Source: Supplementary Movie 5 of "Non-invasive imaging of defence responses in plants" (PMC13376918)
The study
The authors engineer plants that make their own light through the fungal bioluminescence pathway, with no added substrate. In reporter lines, the luciferase gene (nnLuz) is driven by a jasmonate- or salicylate-responsive promoter, and plants are filmed during wounding, infection and insect attack.

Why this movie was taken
It belongs to a set comparing three lines (constitutive, jasmonate reporter, salicylate reporter) under needle wounding, needles dipped in whitefly extract, or live whiteflies. This is the constitutive control: a leaf of a 4-week-old Nicotiana benthamiana with luciferase under the p35S promoter, pricked with needles dipped in homogenised whiteflies (50 insects in 2 mL phosphate buffer). Single view; colour is luminescence intensity (black/blue low, yellow/white high; bar 0 to 16380, one of its middle labels is out of order). Consumer camera, 30 s exposure, ISO 3,200, one picture every 30 min for about 7 days; the printed clock runs from 0 to 165 hours. Frames are repeated in the file. No scale bar.

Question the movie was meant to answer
When luciferase is expressed constitutively, does light emission change after pricking with whitefly extract, and if so where and when?

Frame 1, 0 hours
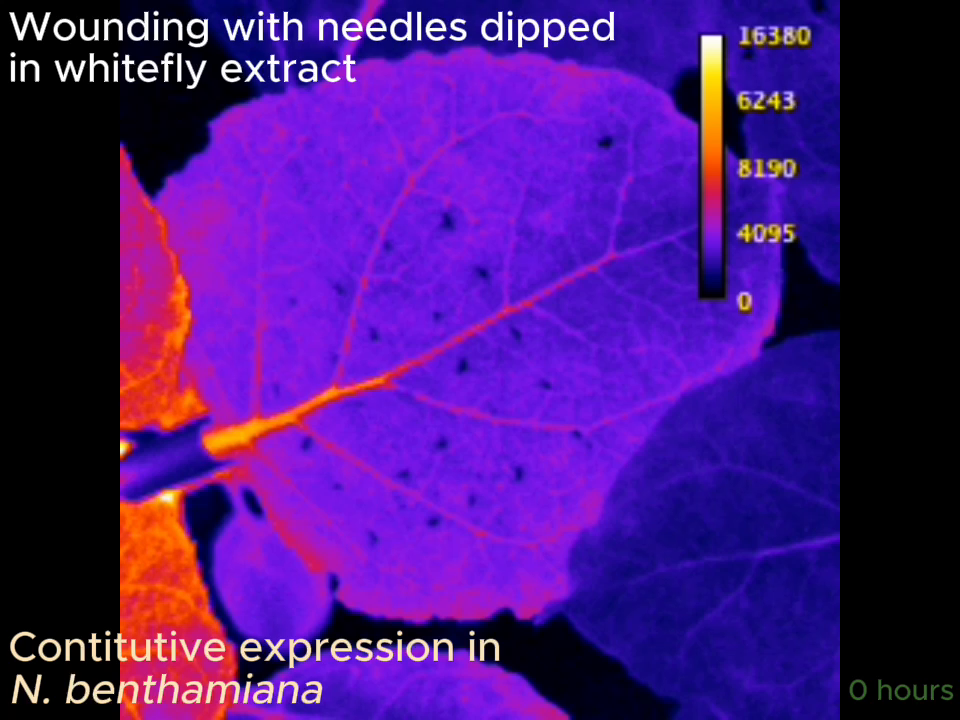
This *N. benthamiana* leaf makes its own light: its cells convert caffeic acid, a phenylpropanoid intermediate, into hispidin and then 3-hydroxyhispidin, which nnLuz luciferase oxidises with oxygen to emit a photon. In the fungal pathway the spent product can be recycled to caffeic acid. Because p35S drives luciferase more or less steadily here, a change in light need not mean a hormone has switched on the reporter; it could come from precursor supply, oxygen, NADPH or cell survival. That makes this line the control for the jasmonate and salicylate reporters. Pricking with whitefly extract combines mechanical damage with insect-derived molecules, so this movie alone cannot separate the two.

The leaf has already been pricked. Small dark spots scattered through the lamina on both sides of the midrib are most likely punctures, where cells were crushed or lost and no longer glow. No bright halo surrounds them yet, so the surviving neighbours show no local response. The blade glows at a low, fairly even level, while the midrib, above all near the petiole, and the lateral veins are brighter, perhaps from thicker tissue or richer phenylpropanoid metabolism. Neighbouring leaves range from much brighter to dimmer, probably reflecting age, physiology or position, so the pricked leaf is best compared with itself over time.

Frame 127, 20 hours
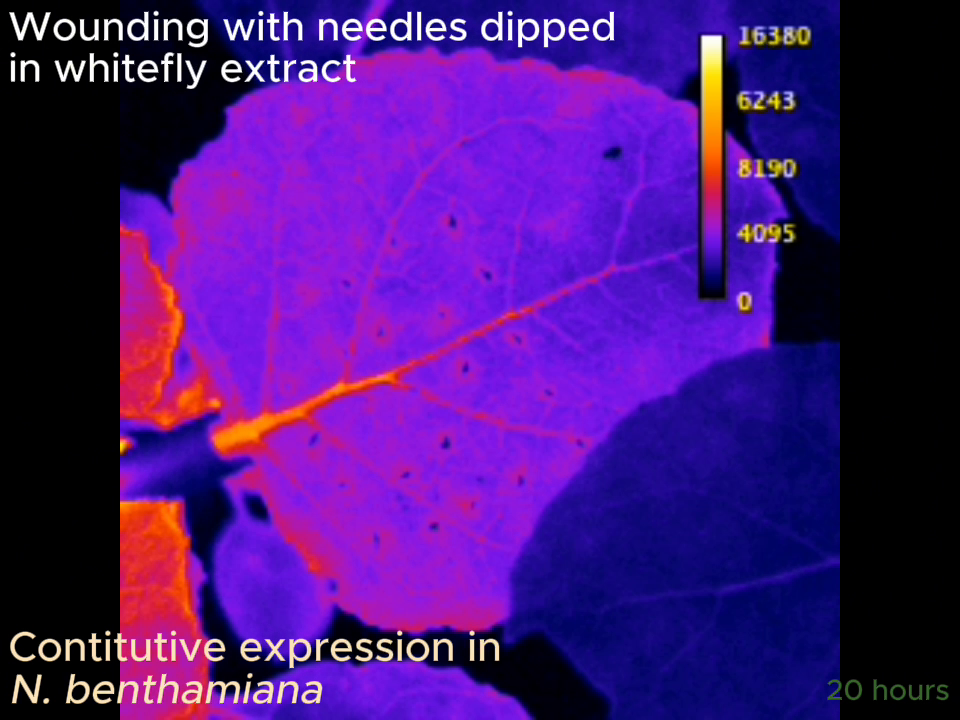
Living cells around many punctures now emit more light than the surrounding blade, so wounding with extract raises luminescence locally even in this constitutive line. The dark patches first shrink, and by about 3-4 hours faint rims only about 5% above the blade edge many of them; from about 15 hours the rims are clearer, 10-15% above it. They enclose dark centres where crushed cells stay silent, form narrow collars and do not visibly spread along veins.

Rims within hours fit induced phenolic metabolism: in safflower leaves PAL transcripts rise by 3 hours after wounding (PMC4069684), and here that would probably feed more caffeic acid to the light pathway. Easier oxygen entry or wound-sensitive p35S activity remains possible. Between about 8 and 16 hours, cells beside three wounds, including one near the lower margin, go dark in angular patches and then recover, so they were suppressed, not killed; flooded air spaces or low oxygen are guesses. The large spot near the tip gains no rim and may be an older hole.

The whole blade brightens by about 20%, peaks near 15 hours and is already falling. A constitutive leaf carrying live whiteflies rises equally at the same hour, so pricking need not cause this. The dim neighbour moves or grows over part of the blade, hiding its light.

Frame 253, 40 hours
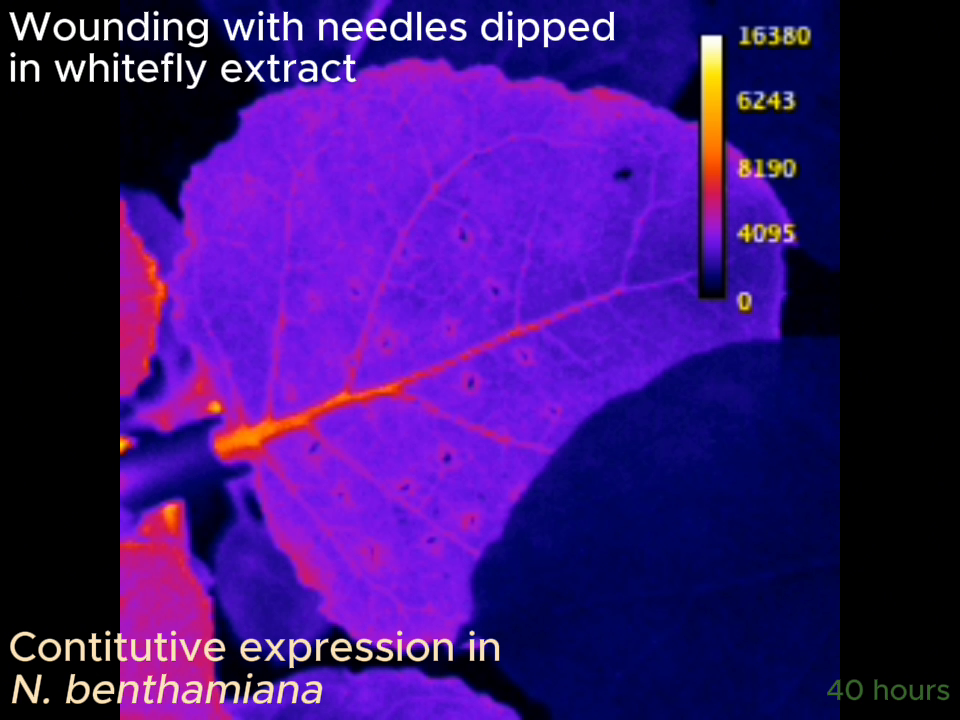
The cells around the punctures keep up their local response while the leaf as a whole cycles. By 40 hours, several wounds still have narrow bright collars around dark centres, and the collars' excess over the blade is as large as at 20 hours. They have not visibly widened or joined, so any signal from crushed cells or extract probably acts over a short range. Persistence for a day or more fits sustained phenylpropanoid defence or wall reinforcement in surviving cells better than a brief oxidative burst, though light alone cannot identify the pathway.

The blade falls from its first peak to about its starting level near 27 hours, then brightens slightly to a second peak near 38-40 hours, a day after the first; the midrib and a neighbouring leaf do the same. A shared rise and fall spaced about 24 hours apart points to a daily rhythm in light metabolism rather than to wounding. The dimmer overlapping neighbour loses more light than this leaf, perhaps because it is older or shaded. The midrib stays brightest. The large spot near the tip still lacks a rim, and the overlapping neighbour now hides some punctures.

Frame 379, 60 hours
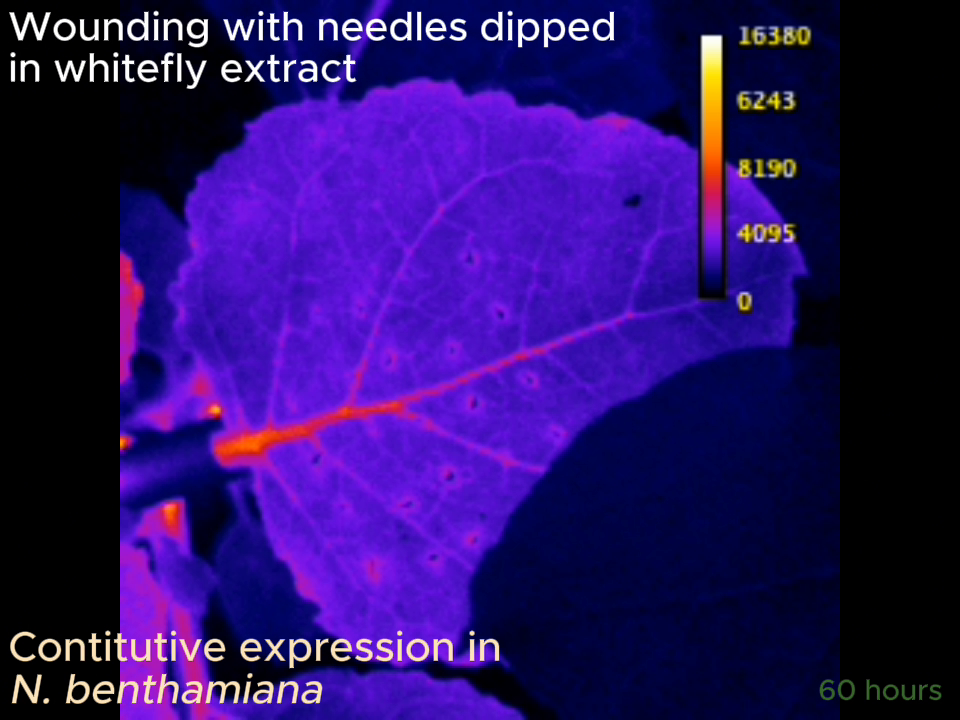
The leaf's light-producing metabolism steps down and then pauses, and the wound collars follow it. The blade loses about a fifth of its light between about 42 and 52 hours, then holds and rises very slightly toward about 62 hours, roughly a day after the previous peak; the midrib and lateral veins change with it, and neighbouring leaves dim too. A daily rhythm is therefore probably riding on a slower decline in precursor, carbon, reducing power or expression. If the plants are kept dark for filming, sugar depletion would be a plausible driver, but the movie cannot show this.

Cells around many punctures still outshine the nearby blade by about 15%, the same proportion as at 40 hours. Their collars are dimmer in absolute terms only because the blade is dimmer, and they are no wider. Probably these cells keep a higher phenylpropanoid flux on a shrinking common supply. Many dark centres have become smaller and lighter, so there is no sign of spreading cell death; light from the surrounding collar or slight closure of the small holes could fill them in. The large spot near the tip remains dark and rimless.

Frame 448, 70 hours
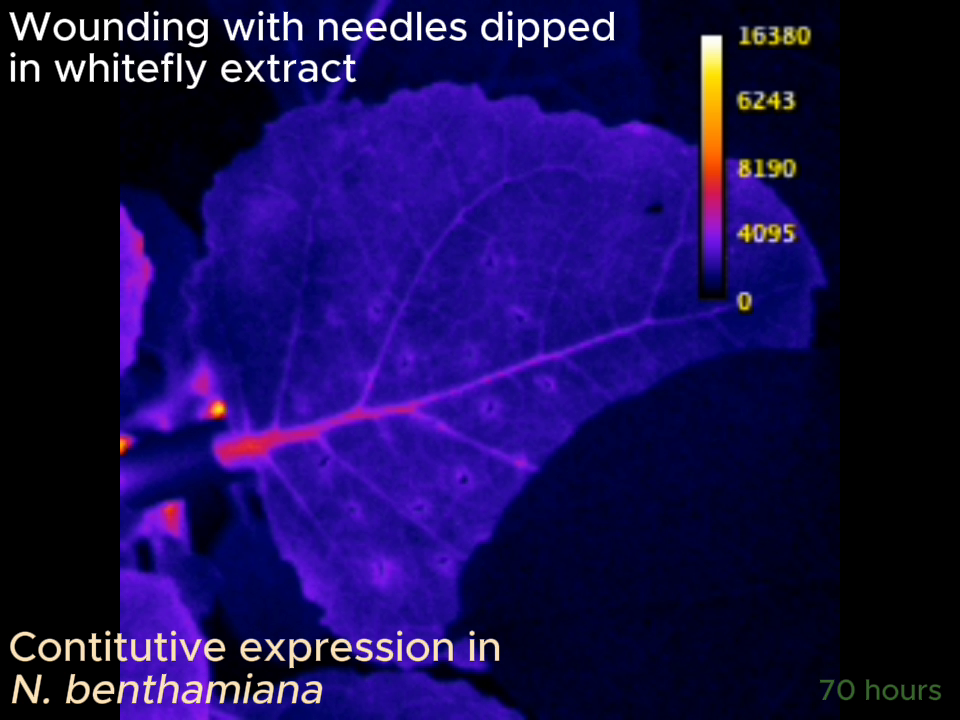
The leaf's light production enters another decline: the blade is nearly steady until about 65 hours, then loses more than a third of its light, so the levelling-off at 60 hours was only a pause. The midrib and lateral veins weaken too, as do neighbouring leaves, again favouring a shared metabolic or daily-rhythm change over spreading wound damage; the previous fall began about a day earlier.

The loss is uneven. Tissue between the veins near the leaf base darkens most, to about half, while a patch nearer the margin holds more light, suggesting that local precursor supply or cell condition varies. A small structure beside the petiole, possibly an axillary bud or young shoot, brightens by about a third while the blade fades, which argues against a simple camera-wide drop, though less overlap by the leaf could contribute. Young tissue probably keeps a stronger carbon and phenylpropanoid supply than this mature leaf.

Cells around many punctures stand out more in proportion, now about a fifth or more above the fading blade, although their absolute excess has not grown. The wound response therefore holds while the rest of the leaf runs down. Most dark centres have filled in nearly to the blade's level, so the response remains local without spreading death.

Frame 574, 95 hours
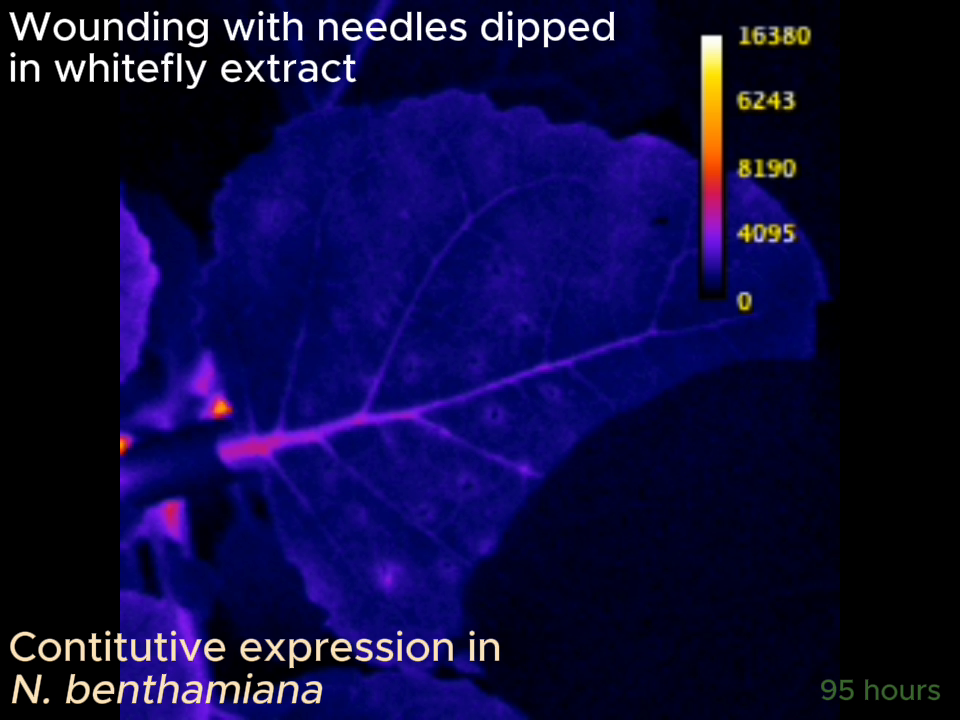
The leaf's light metabolism runs down in daily steps. The blade holds nearly level from about 75 to 88 hours, with a slight peak near 86, then fades by about a third by 95 hours, along with the midrib, lateral veins and a neighbouring leaf. Falls starting near 42, 66 and 89 hours, after small peaks at similar spacing, make a rhythm of about 24 hours in precursor, sugar or reductant supply likely, superimposed on ageing or starvation. Constitutive plants pricked with clean needles or carrying live whiteflies peak and fall at nearly the same hours, so the steps are not a wound response; a clock and a room cycle would look alike.

The probable bud beside the petiole remains far brighter than the blade and seems to enlarge, though it loses about a quarter of its intensity by 95 hours. Growing tissue probably retains a better carbon and phenylpropanoid supply.

Cells around several punctures hold their proportional lead over the blade until about 85 hours; by 95 the absolute excess of most has fallen by more than half. One site near the lower margin keeps most of its light and stands out increasingly: it is one of the wounds where neighbouring cells went dark and recovered during the first day. No dark centre spreads, so the general fading is unlikely to be expanding necrosis.

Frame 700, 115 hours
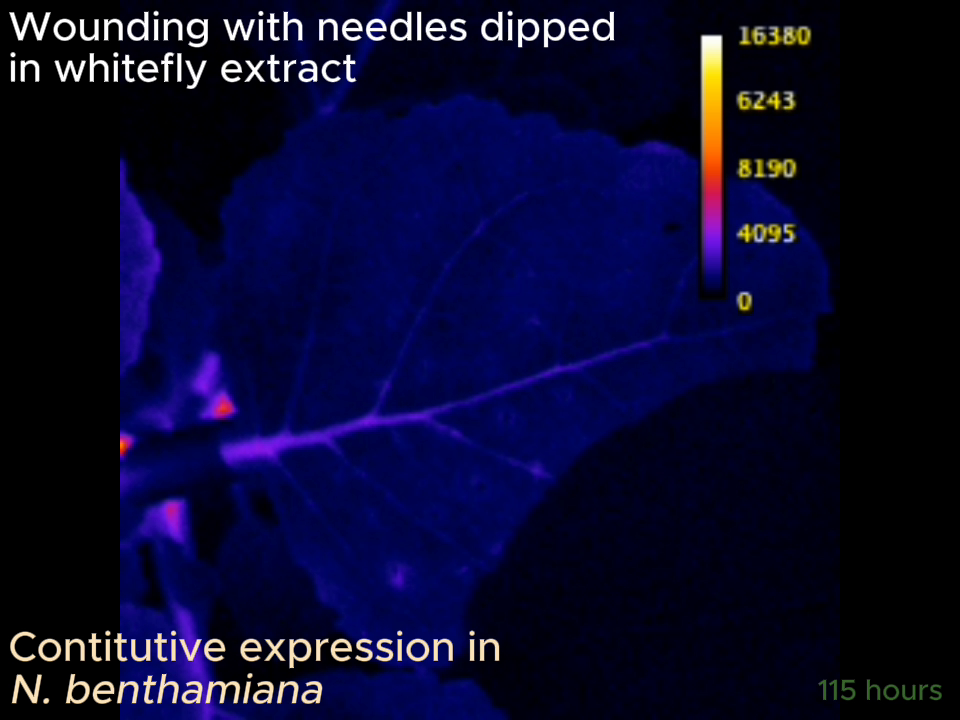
The mature leaf's light metabolism steps down again. The blade dims from 95 to about 100 hours, holds nearly level to about 112, then drops by about a fifth by 115. This repeats, slightly early, the daily pattern of a pause or small rise followed by a fall, and so supports a roughly daily rhythm in precursor, sugar or reductant supply on top of ageing or starvation.

The midrib loses much of its brightness near the petiole. The patch near the basal margin fades to the level of the mid-blade but still outshines the tissue between the basal veins about twofold, so the unevenness of the leaf persists. The probable bud also loses about a third of its intensity, so young tissue is better supplied but not exempt from the shared decline.

Cells around many punctures keep thin collars until about 110 hours; by 115 these are faint in absolute light, yet several still exceed the very dim blade by a tenth to a quarter. The site near the lower margin remains distinct. The dark centres have not spread, so the local response is probably fading as surviving cells return toward the blade's level, rather than dying.

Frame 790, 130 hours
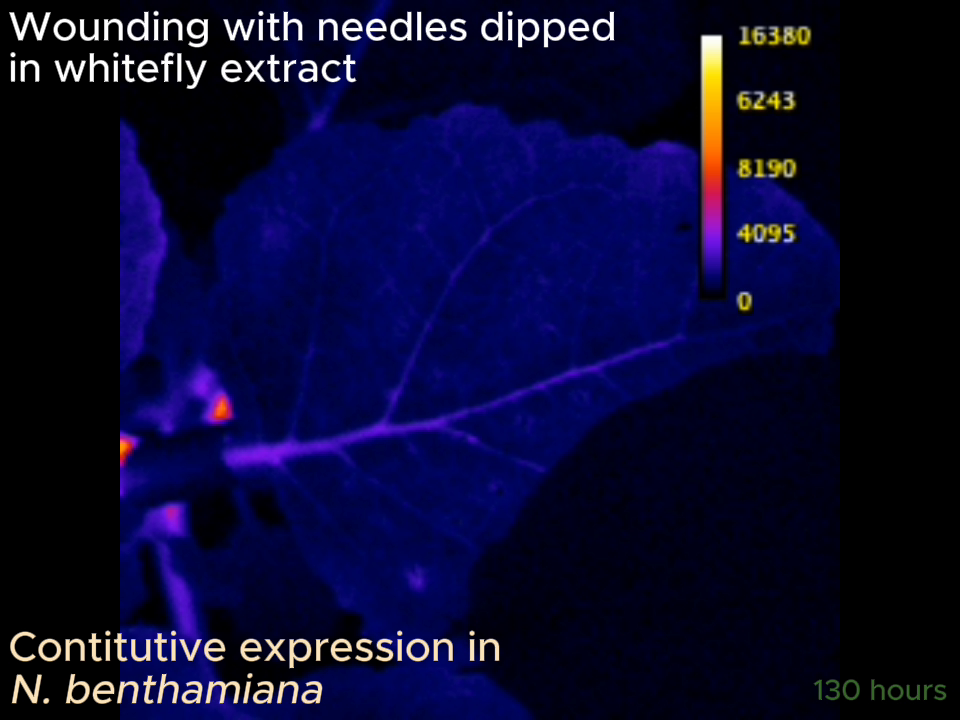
The leaf's light metabolism stops falling and partly recovers. From about 118 hours, and most clearly from 122 to 126, the upper half of the blade regains about a quarter of its light, its large lateral vein rises in proportion, and finer branches show toward the upper margin. The midrib does not recover, and the lower blade hardly changes, so the recovery is regional rather than confined to vascular tissue. In the hour after 116.5 hours the leaf also shifts slightly, and in the needle-only plant the shoot swings and returns at the same hour. A shared disturbance such as watering is therefore possible; it could have aided recovery, while the shift probably sharpened fine veins.

The probable bud beside the petiole brightens by about 40% from 120 hours, so its weakening at 115 hours was temporary. The adjacent leaf stays nearly level or slightly dimmer, so the recovery is not shared by all tissues. A rebound after 117 hours fits a daily rhythm on top of ageing, but its coincidence with the disturbance weakens that reading of this one cycle.

Cells at the lower-margin wound still clearly outshine the blade, and several other punctures keep faint rims. None visibly widens, and the recovery is not centred on wounds, so it gives no sign of a renewed wound response.

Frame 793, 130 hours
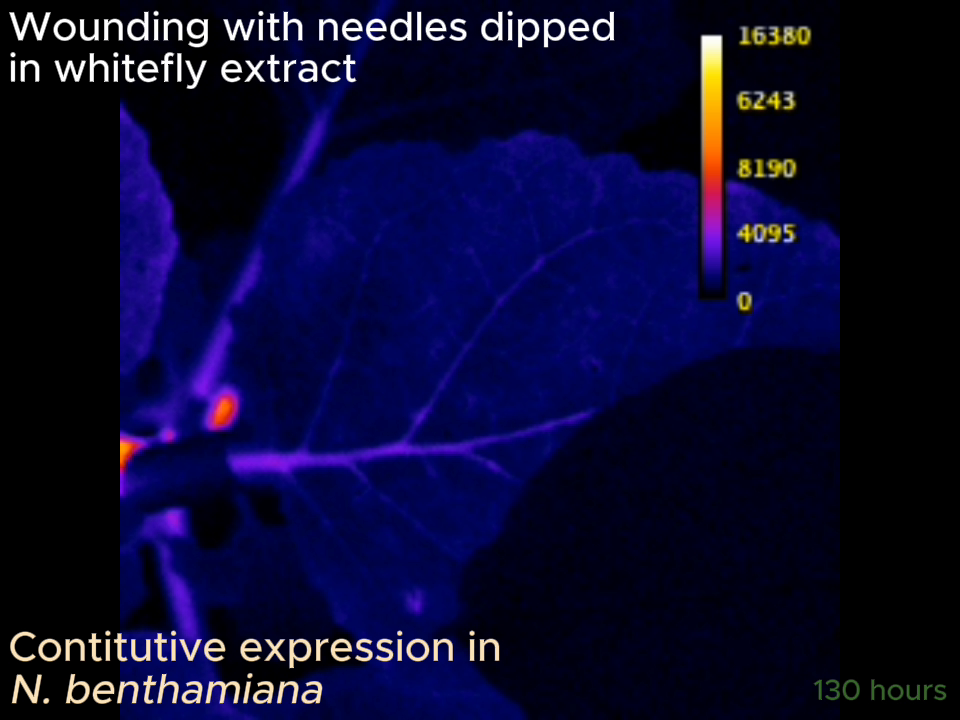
The shoot shifts abruptly without an evident change in light metabolism. Within one 30-minute interval, the blade swings about its nearly fixed petiole base and the overlapping neighbour hides more of its distal part. Other leaves also move, so this is not a simple camera shift. Release of a leaf snagged on its neighbour, or disturbance of the plant such as during watering, seems likelier than growth or a slow daily leaf movement; a sudden turgor change is possible.

A bright petiole or stem behind the blade base has been uncovered rather than newly activated. The probable bud also emerges more fully as a rounded structure, so some of its earlier apparent enlargement or brightening may have been changing overlap rather than growth.

The veins and visible blade keep similar brightness, and cells at the lower-margin wound retain their collar. The movement therefore triggers no obvious immediate light response, though hidden tissue cannot be judged.

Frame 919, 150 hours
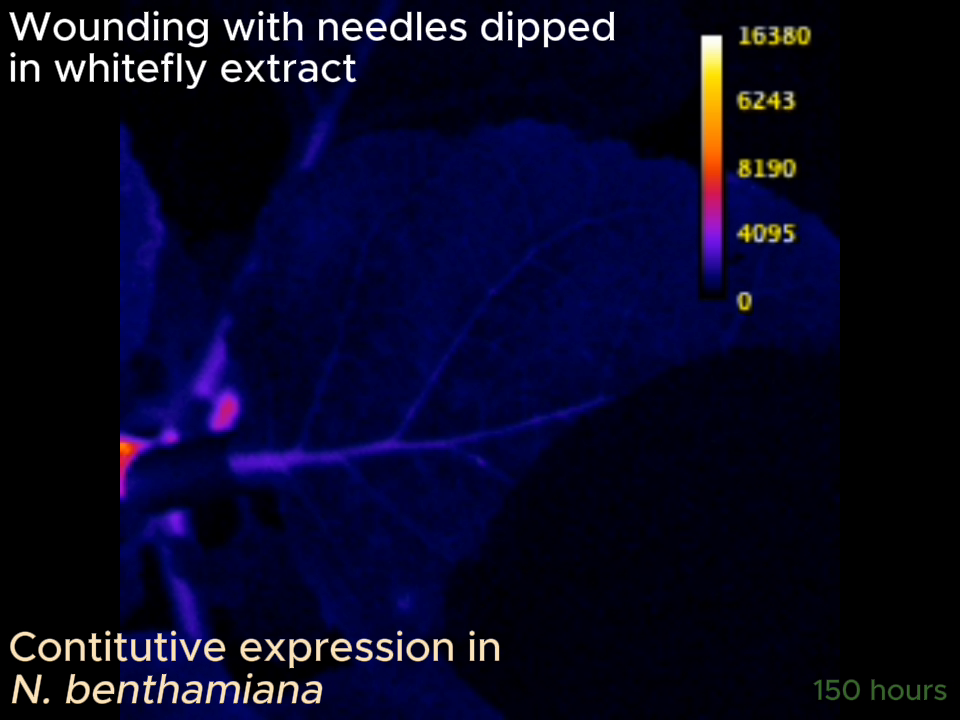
The leaf's partial recovery ends and its light metabolism steps down again. The blade and veins hold to about 136 hours, then lose about a third to two-fifths and a fifth of their light respectively by 144-146 and level off; finer branches near the upper margin almost vanish, leaving a dim, nearly uniform blade with only the midrib and main laterals distinct. This fall comes about a day after the one before 117 hours and again follows the timing of the other constitutive plants, which supports a shared daily rhythm in precursor, sugar or reductant supply, although a rhythm in the room would look the same.

The probable bud also dims by about a third, mostly between 135 and 144 hours. The leaf across the stem falls over the same hours but goes on dimming slowly to about 150, after the blade has levelled, so tissues follow a common fall with somewhat different tails. The blade slowly shifts over the stem behind it, so part of that stem's dimming is concealment. Slight defocus could soften fine veins but would not readily explain the bud's fading.

Cells at the lower-margin wound keep only a faint glow, and other collars are practically gone: the local response has nearly merged into the leaf's low baseline, without visible spread of dead tissue.

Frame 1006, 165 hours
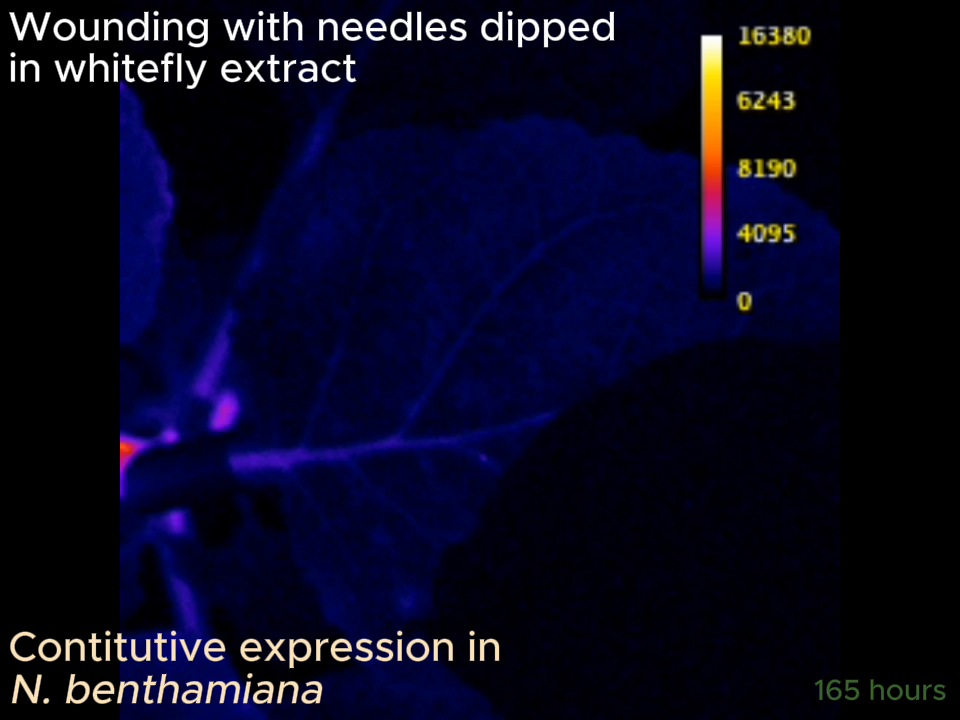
The leaf ends the movie still glowing faintly, at its lowest level, about an eighth of its starting light. Its light metabolism holds almost steady to about 155 hours, shows a barely visible rise near 160, then eases down again: the midrib, laterals and blade fade by 165, and the probable bud dims gradually over the last ten hours. The neighbouring leaf across the stem rises and falls with the blade. This last small peak comes about a day after the one near 136, fitting a rhythm in precursor, sugar or reductant supply, though a room cycle is not excluded. The stem node stays brightest, probably because young, growing tissue is better supplied.

Cells at the lower-margin wound keep only a trace of glow, and no wound centre visibly expands. Over the whole movie, light rose after pricking with extract only in narrow collars, faint by about 4 hours, clear from 15, proportionally strongest near 75-85 and faint by 115. Clean-needle wounds in another constitutive plant also gain collars, so extract is not required for them. Even with constitutive luciferase, wounds can therefore alter light locally, so similar collars in the hormone reporters need not reflect promoter activation alone.

